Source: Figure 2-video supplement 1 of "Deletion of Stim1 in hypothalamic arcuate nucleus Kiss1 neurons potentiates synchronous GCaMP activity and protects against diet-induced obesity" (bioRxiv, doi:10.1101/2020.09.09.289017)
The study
The authors delete Stim1, an endoplasmic reticulum calcium sensor, in the Kiss1 neurons of female mice, and test what this does to calcium signalling, excitability and energy balance, using brain slices and whole animals.

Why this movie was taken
It shows the calcium imaging used to test the neurokinin B receptor (TacR3) agonist senktide. Kiss1 neurons in the arcuate nucleus express the calcium sensor GCaMP6s (shown in grey, brighter when calcium rises) from a Cre-dependent virus injected on both sides. A living slice is filmed by spinning disk confocal microscopy in a single focal plane, at 32°C, before and after 1 µM senktide is added to the bath. The movie covers 20 min in 47 frames, about 26 s apart if evenly spaced. The analysis used 2 min before and 18 min after the drug, but the exact time of addition in this movie is not given. Genotype is not stated, probably the Kiss1-Cre control. One panel; no scale bar or clock is visible in the frames supplied.

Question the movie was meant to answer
Does GCaMP6s fluorescence in arcuate Kiss1 neurons change after senktide, and if so when, in which cells, and for how long?

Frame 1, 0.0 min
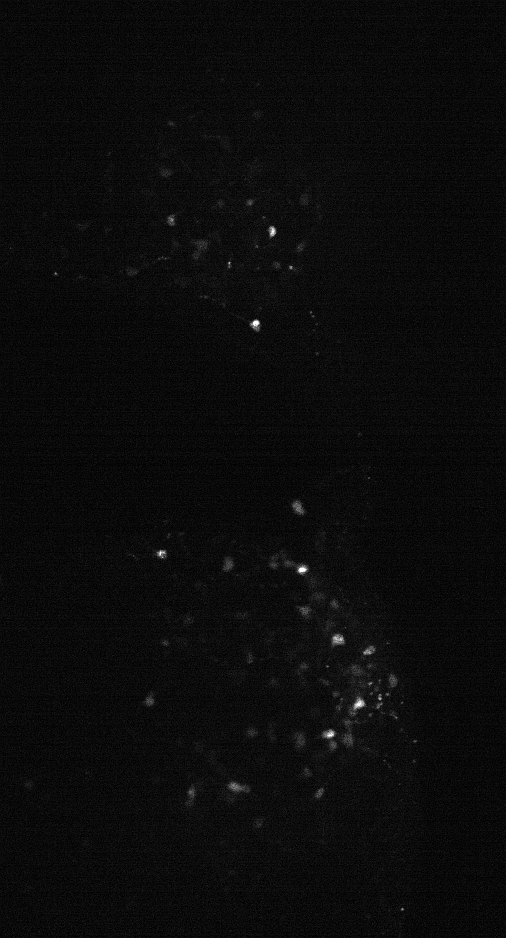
The two arcuate nuclei, one on each side of the third ventricle, contain the Kiss1 neurons that drive pulsatile GnRH release. From other work, most of these cells also make neurokinin B and dynorphin, and they excite one another across the midline (PMC4995096). Their own neurokinin B was long thought to synchronize them and dynorphin to end each burst. Slices from male mice suggest instead that glutamate starts the synchrony, neurokinin B amplifies it and dynorphin gates its start (PMC7618808). TacR3 couples through Gq to phospholipase C and IP3, which releases calcium from the endoplasmic reticulum. It also depolarizes the cell, mainly through TRPC5 with voltage-gated calcium channels (PMC11643640). Stim1 senses store depletion and gates calcium refilling. Senktide will drive TacR3 directly across the slice, so the test is how strongly and how long each cell's calcium rises.

At this point, presumably before the drug, the population looks mostly quiet. Many somata in both nuclei carry only faint GCaMP6s signal, while a handful are bright, and beaded processes run through a dense cluster in the more strongly labelled nucleus. The dark gap between the nuclei is the ventricle, narrowing to a strand that is probably its floor. The cluster therefore probably lies at the ventral margin, against the tissue edge, with the sparser cells dorsal to it. Bright cells may be spontaneously active, but heavy sensor expression, poor health or a better focal position would look the same. The imbalance between sides could reflect virus uptake or slice angle. Each cell's later change from its own baseline will be more informative.

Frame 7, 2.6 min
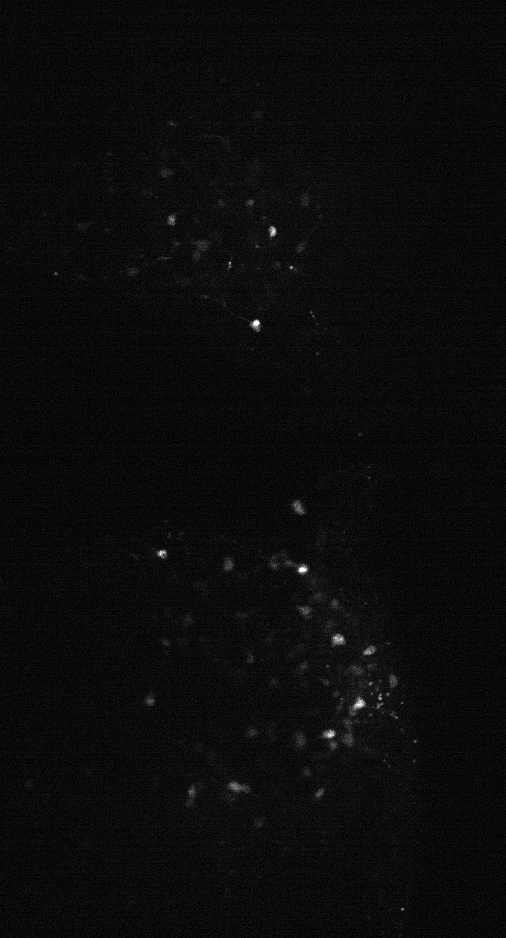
The Kiss1 network stays at rest through these 2.6 min: no soma in either nucleus shows a GCaMP6s rise beyond frame-to-frame flicker, and the faint cells stay faint. One faint soma in the less strongly labelled nucleus does the opposite, losing about a quarter of its signal from the first frame onward, so resting calcium was probably settling in at least that cell. The same few cells stay bright throughout, which argues against their having been caught in a passing burst at the start. Steady heavy sensor expression or chronically raised calcium, as in a stressed cell, fits better, though tonic firing could also hold GCaMP6s at a plateau. With about 26 s between frames, brief calcium transients could go unseen, so this shows only that there is no sustained or slowly building rise.

If senktide went in near 2 min, as in the analysis, the lack of response by 2.6 min probably means the drug is still washing in and diffusing to TacR3 within the tissue. It does not yet show that the cells are insensitive. The flat signal gives almost every cell a usable baseline.

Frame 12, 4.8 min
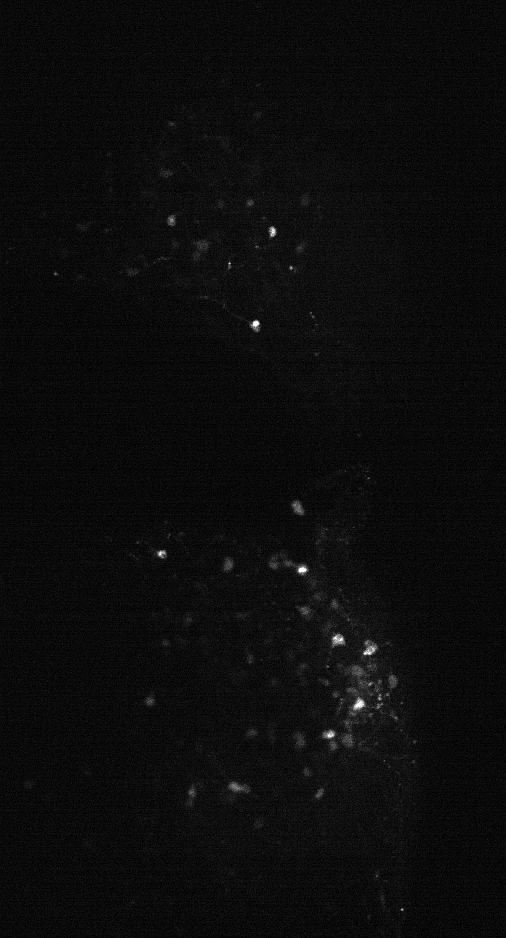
The Kiss1 network now begins to activate, and the earliest sign is in a fibre rather than a soma. A distal process running along the tissue edge, well beyond the dense cluster, brightens between 3.5 and 4.3 min while somata are still near baseline. By 4.8 min calcium rises in several somata of the cluster among the beaded processes. One moderately bright soma there gains signal over a larger area, perhaps because an adjoining cell lights up, and several faint neighbours emerge. The fibre plexus at the floor of the ventricle brightens too. From other work, Kiss1 and neurokinin B axons run and cross in the internal zone of the median eminence (PMC4995096). Most dorsal somata change little, and the other nucleus shows only a slight diffuse gain.

This fits senktide reaching TacR3 and supports the wash-in delay suggested earlier, although a spontaneous network event remains possible. Fibre signal before and alongside the soma rise suggests firing that opens voltage-gated calcium channels along neurites, or direct drive of the fibres by the drug, probably together with IP3-driven store release. The cluster may lead because it lies at the tissue edge where the drug arrives first, or because its cells are more excitable.

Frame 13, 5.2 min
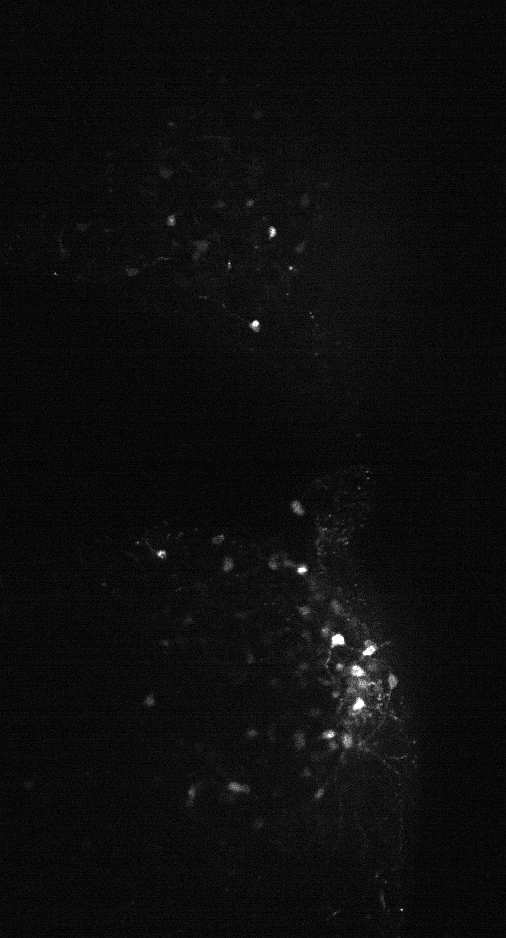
The response becomes a strong, coordinated activation of the dense cluster. Within one 26 s interval, several of its somata rise sharply in GCaMP6s signal, including one that was dim at 4.8 min, and fainter neighbours emerge. The enlarged profile noted earlier now shows a very bright soma against a dimmer one, supporting two adjoining cells.

Calcium also rises along neurites leaving these somata, through the plexus at the floor of the ventricle and in fibres well beyond the cluster. Such cell-wide signal fits depolarization and spiking that open voltage-gated channels, probably alongside TacR3-driven store release. Active fibres could release neurokinin B and recruit neighbours, but senktide acting on every cell at once would look similar at this frame rate.

Recruitment is uneven but no longer one-sided. Near the ventricle a faint cell appears, and a beaded process attached to one of the steadily bright cells doubles in signal while its soma gains at most a tenth. In the other nucleus the diffuse plexus brightens and an outlying soma with a thin process starts to rise. Most other somata there and the dorsal cells here hardly change. Uneven drug arrival, TacR3 level or cell health could explain this.

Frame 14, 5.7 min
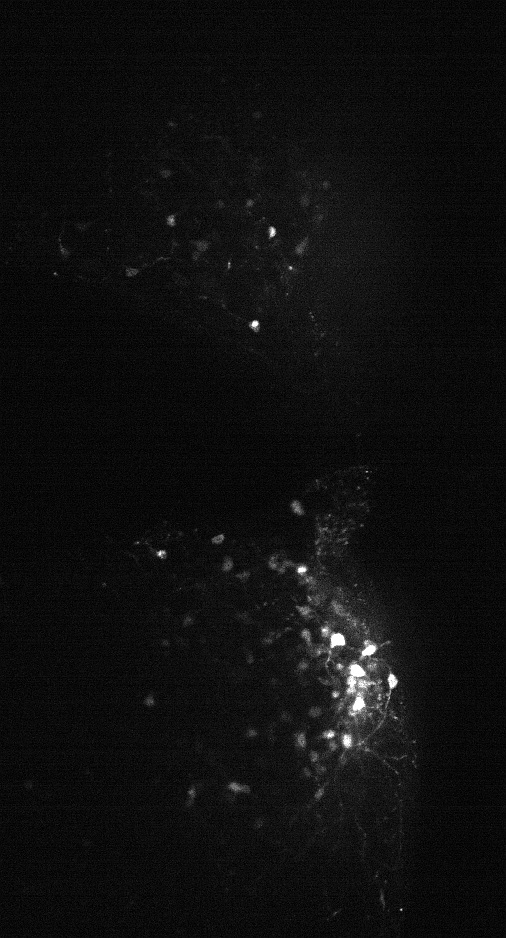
Activation now spreads outward from the cluster while the first responders stay high. In this 26 s, the soma at the cluster's outer edge, against the tissue border, goes from moderate to very bright. Its long neurite lights up along its length, so calcium is rising throughout the cell, as expected if it is firing. Dim somata between and around the early cells gain signal, and others emerge dorsally. The plexus at the floor of the ventricle and the long fibres beyond the cluster brighten too. The other nucleus, which began to join a frame earlier, strengthens: its ventral plexus brightens and several outlying somata rise.

Recruitment over tens of seconds is slow for fast synaptic spread. It fits senktide still penetrating the tissue, cells reaching threshold at different times, or released neurokinin B adding to the drug. The early somata look saturated, so further rises would be hidden. Their persistence suggests sustained or repeated firing, perhaps with store release. Two elongated cells on the far dorsolateral flank stay flat, which suggests a fixed cause such as poor health or little TacR3. The bright cell near the ventricle is less clearly unresponsive, because its beaded process stays lit.

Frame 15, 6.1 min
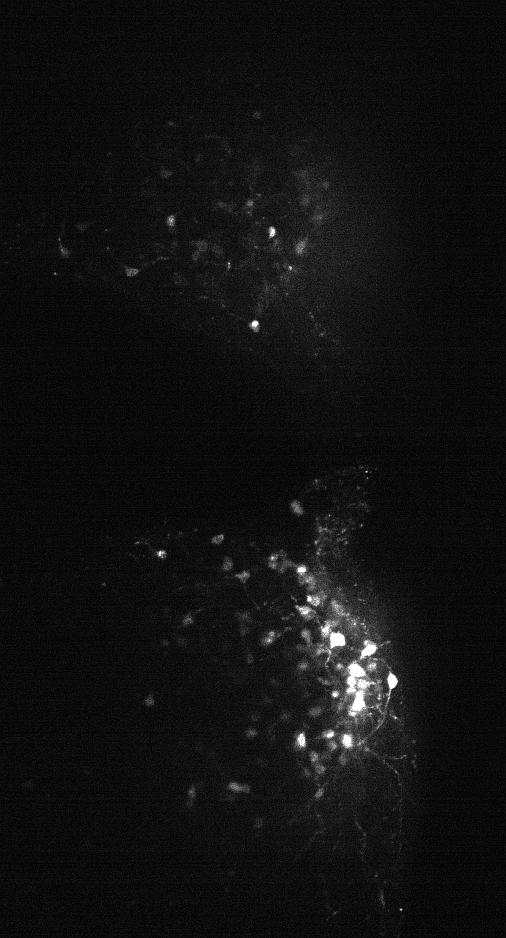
Recruitment now reaches most of the more strongly labelled nucleus while most early responders hold their high calcium. In this 26 s, somata strung out from the cluster toward the ventricle wall brighten. So do dim cells dorsal to the cluster, including two whose dendrite-like processes now show, and a previously moderate soma on the lateral flank becomes very bright. Inside the cluster, a cell beside the early ones joins them, and the long fibres can be followed farther.

The other nucleus is now clearly involved: several somata and the plexus between them rise together, most strongly at its ventral side, as in the first nucleus. A response on both sides favours bath-wide TacR3 activation over a spontaneous local event, although the known crossed connections between the nuclei could contribute. Its lag and small size could reflect slower drug access, deeper cells or less sensor.

The core cells show no decline after about a minute, so firing, store release or both must be outlasting calcium clearance. One early cell near the ventricle has already stopped rising, a first sign that responses will differ in length. The elongated dorsolateral cells remain unchanged.

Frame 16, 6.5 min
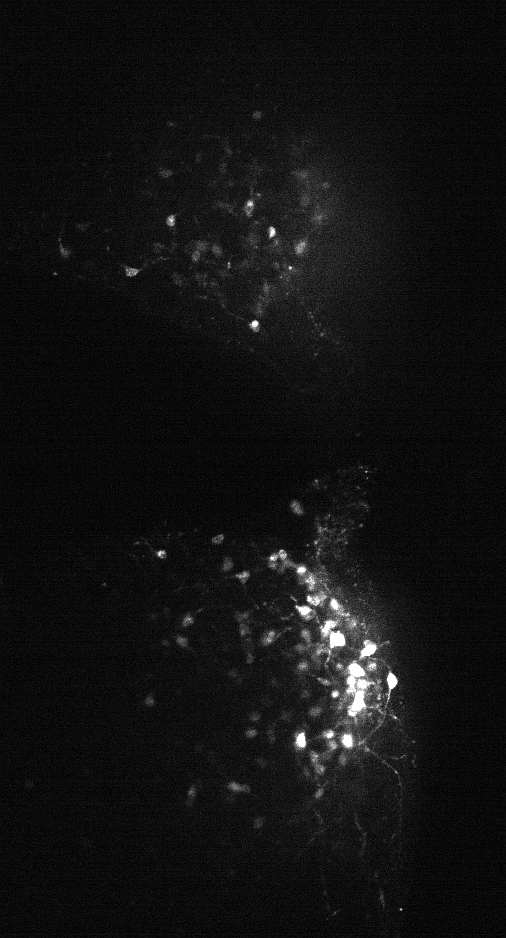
The late-recruited Kiss1 neurons now drive the response, while the first cluster holds a plateau. In this 26 s, calcium climbs along the row of somata running from the cluster to the ventricle wall. A dim soma there becomes bright, its neighbours strengthen, and at the ventricular end a hazy group resolves into distinct bright cells. Dorsal to the cluster, a nearly invisible soma and a column of faint ones emerge. In the other nucleus one soma brightens sharply and dim cells nearby rise, so individual cells there can respond clearly despite the lag.

The order is similar on both sides: cells at the presumed ventral margin lead and dorsal cells follow. Staggered onsets suggest that each cell crosses its own threshold as TacR3 drive builds, through drug penetration, receptor level or released neurokinin B. The edge cell's neurite and a few distal fibres look slightly fainter while their likely source somata stay bright, perhaps because neurite calcium clears faster or firing is easing; focus could also contribute. Sustained somatic calcium probably reflects continued entry with store release. The elongated dorsolateral cells remain unchanged.

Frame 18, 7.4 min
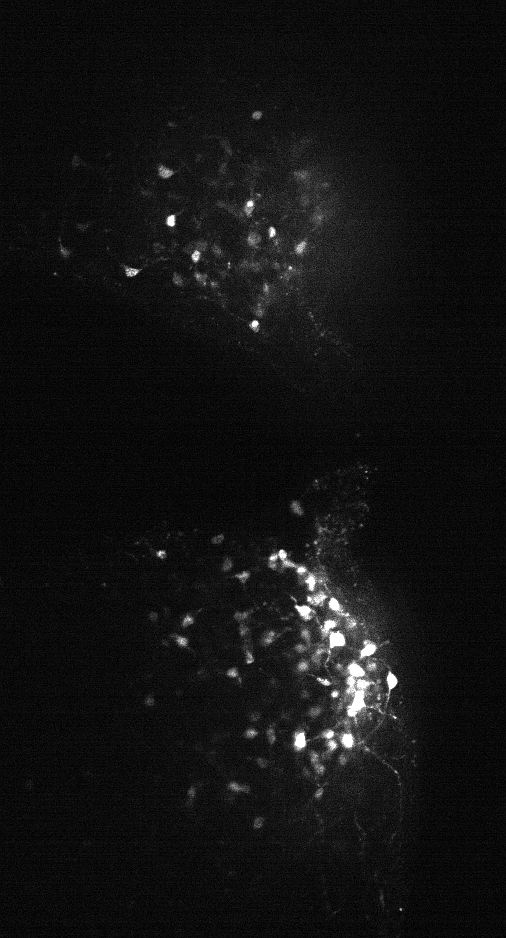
The better-labelled nucleus reaches its overall calcium peak at about 7.0 min and starts to slip by 7.4 min, even as late Kiss1 neurons keep joining. On the dorsal side, a barely visible soma brightens over these 52 s until a short process shows. The lowest cell of the faint column and several scattered neighbours rise too, as does another soma in the row toward the ventricle. The other nucleus is still climbing: two dim somata become distinct and an already visible one brightens, so its response is delayed rather than absent. These gradual rises fit TacR3 drive still building toward each cell's threshold.

The overall turn comes first from neurites. The long fibres and the edge cell's neurite keep dimming, strengthening the earlier hint, and a few small somata have also passed their peak. Rising somata and the flat dorsolateral cells argue against general bleaching, though a small focus shift could still affect thin fibres. Firing may be slowing, or thin neurites may be clearing calcium faster than somata, where continued entry or store release could hold it high. The early somata still look saturated, so a modest fall there would be hidden.

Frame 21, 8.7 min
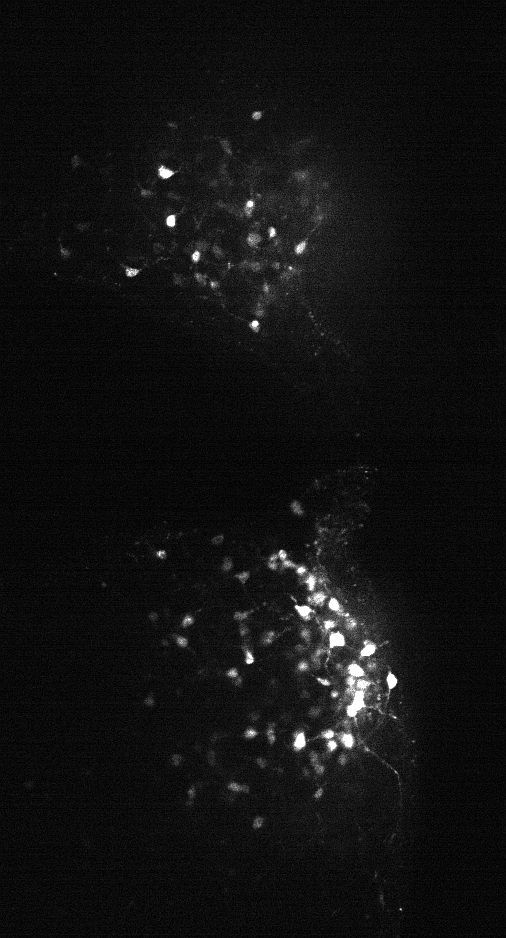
The response has turned: more Kiss1 cells and neurites are now losing calcium than gaining it, although a few neurons still join. In the more strongly labelled nucleus the overall rise is about a sixth below its 7.0 min peak. Even so, a previously undetectable dorsolateral soma emerges by 8.3 min, a fainter one appears nearby, and the lowest cell of the faint column keeps climbing. In the other nucleus, near its peak, one soma becomes very bright by 7.8 min and stays so, and several others strengthen. These late gains again fit cells crossing threshold at different times.

A small soma beside the cluster, several in the row toward the ventricle and some dorsal cells dim, and the early cell near the ventricle has lost more than half of its rise. The decline is therefore no longer confined to neurites. Firing may be slowing, stores running down or TacR3 desensitizing. In other slices a second senktide dose gave about two-thirds of the first response, whereas dynorphin acted mainly on peptide release and left the direct senktide response in place (PMC4995096). Most long fibres and the plexus at the ventricle floor fade further, yet one long fibre stays bright. Several core somata remain near saturation, consistent with continued calcium entry, though this movie cannot isolate Stim1's share.

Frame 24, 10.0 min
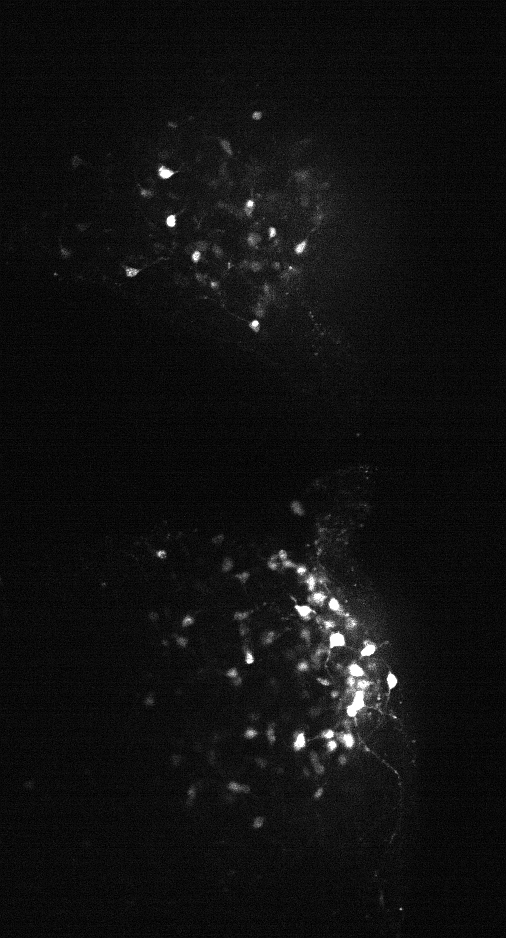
Kiss1 neurons have almost stopped recruiting and most are now losing calcium. Over these 78 s no new soma emerges, and only three cells in the other nucleus and one in the row toward the ventricle still gain. In the more strongly labelled nucleus, a dorsal soma falls to less than half of its peak rise, and small cells beside the cluster, others in the row and faint dorsal cells dim gradually. The long fibre that had stayed bright also weakens, so neurite decline is now general. In the other nucleus the plexus fades while the brightest somata hold. One small soma there, which had peaked at 7.4 min, is already nearly back at rest.

GCaMP6s normally decays within seconds, so the slow fall in most cells probably follows waning calcium input rather than one transient being cleared: slower firing, TacR3 desensitization or store depletion could each contribute. The dorsolateral cells that never responded hold steady, so bleaching explains little of the dimming. Several core somata and the late-rising lowest cell of the faint column remain very bright, consistent with continued calcium entry or firing, but saturation could hide their decline.

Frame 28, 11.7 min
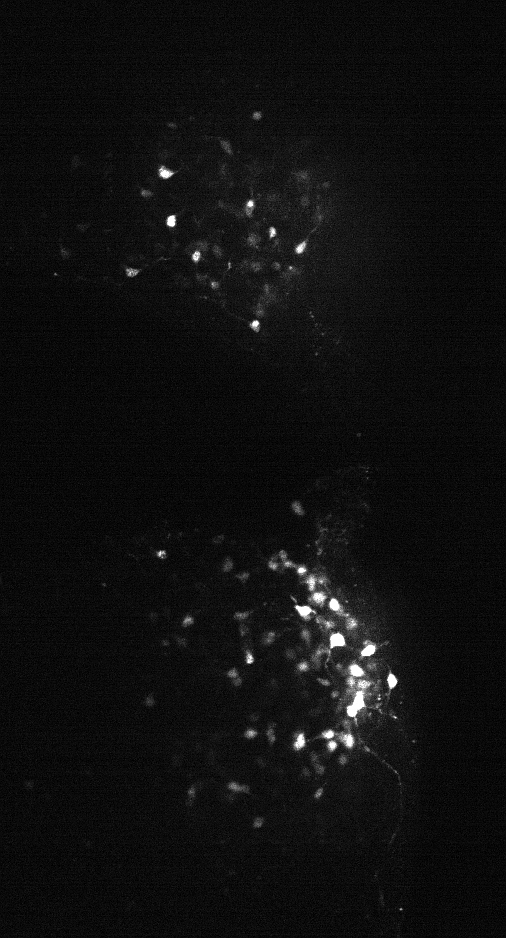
The Kiss1 neurons continue their retreat from peak activation, and the typical cell or neurite is now down to about half of its own rise. The decline reaches a late responder: the lowest cell of the faint column, still near its peak at 10.0 min, dims modestly. In the same nucleus, the dorsal soma that has been falling since about 8 min is close to rest, and the late dorsolateral one almost disappears after lasting only two to three minutes. The pale cells beside the lower bright group and the plexus at the ventricle floor soften. The other nucleus loses some haze, but most of its bright somata persist. No new cell clearly joins, though one faint soma between the column and the cluster is edging up.

The brightest core somata stay at the ceiling while others beside them come down from it, so response duration varies between cells, probably with TacR3 level, firing or calcium entry. The long fibre remains traceable and its decline has slowed. Gradual, unsynchronized fading fits weakening drive or receptor desensitization better than a network-wide shutoff. Steady signal in the nonresponding dorsolateral cells leaves little room for bleaching.

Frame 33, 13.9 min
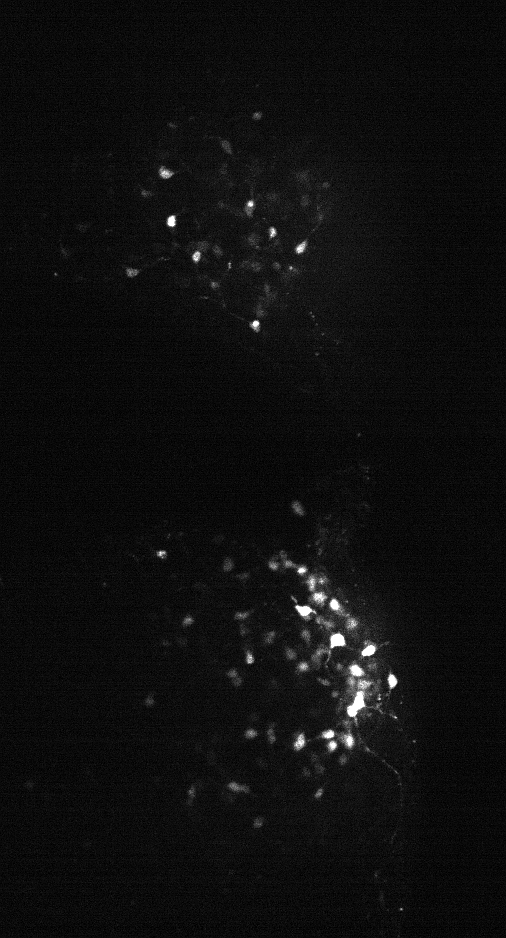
Calcium keeps falling slowly across both Kiss1 populations, but one cell goes the other way. A faint soma between the faint column and the cluster climbs steadily in every frame of this interval, its signal growing by about half, to more than three times its resting level. With senktide presumably still in the bath, TacR3 drive or network input can apparently still raise calcium in single cells. A steady climb over 2 min looks less like a focus jump than like calcium building up in one neuron, although slow local drift cannot be excluded.

Elsewhere, the lowest cell of the faint column dims further, the pale cells beside the lower bright group fade, and the plexus at the ventricle floor and distal long fibre weaken. In the other nucleus, two dorsal somata lose signal while several neighbours hold, so its bright cells are now diverging too. These mixed directions suggest that each cell balances calcium entry, release and clearance separately. A few core somata remain saturated, so their plateau is only a lower bound on calcium. Others in the core have dropped clearly below the ceiling, so the cluster does not act as one.

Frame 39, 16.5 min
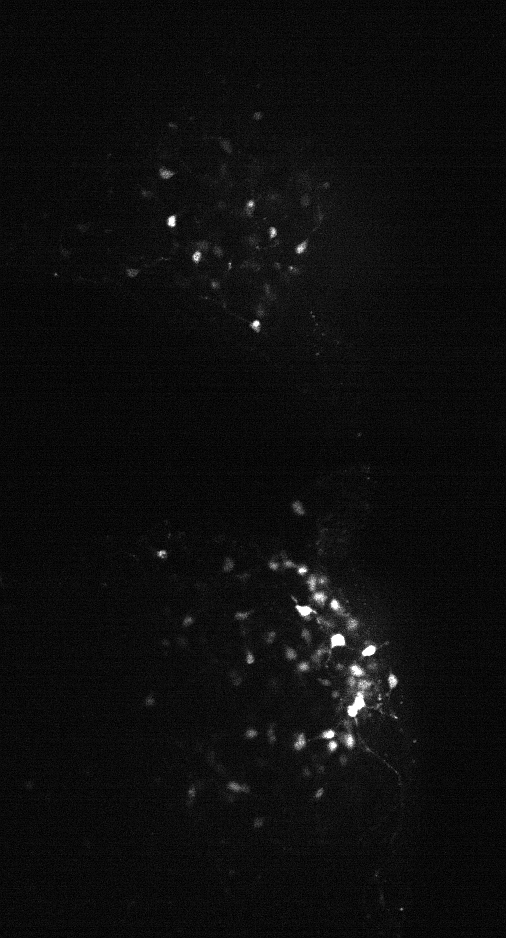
Calcium input keeps weakening in the Kiss1 neurons, and the fall now shows in a cell that had been too bright to read. The soma at the outer edge of the cluster, against the tissue border, drops gradually through the interval until its interior grades to grey. A few core neighbours stay saturated while others decline, so exit from the plateau still varies from cell to cell, and some may be falling unseen.

On the dorsal side, one of a pair of faint somata almost vanishes by about 16 min. In the other nucleus, the two dorsal somata that were already losing signal dim further while a close neighbour holds. Waning firing, TacR3 desensitization or reduced calcium entry could each explain this.

The late-rising soma gains a little more and levels off. A faint elongated profile on the dorsolateral side sharpens at about 15.2 min; it was already present at the start, so a small return of the focal plane is likelier than a late response. Some 12 min after onset, the typical cell or neurite keeps only about a quarter of its own peak rise. About a fifth of those in the better-labelled nucleus still hold more than half, consistent with ongoing drive and calcium entry in that minority.

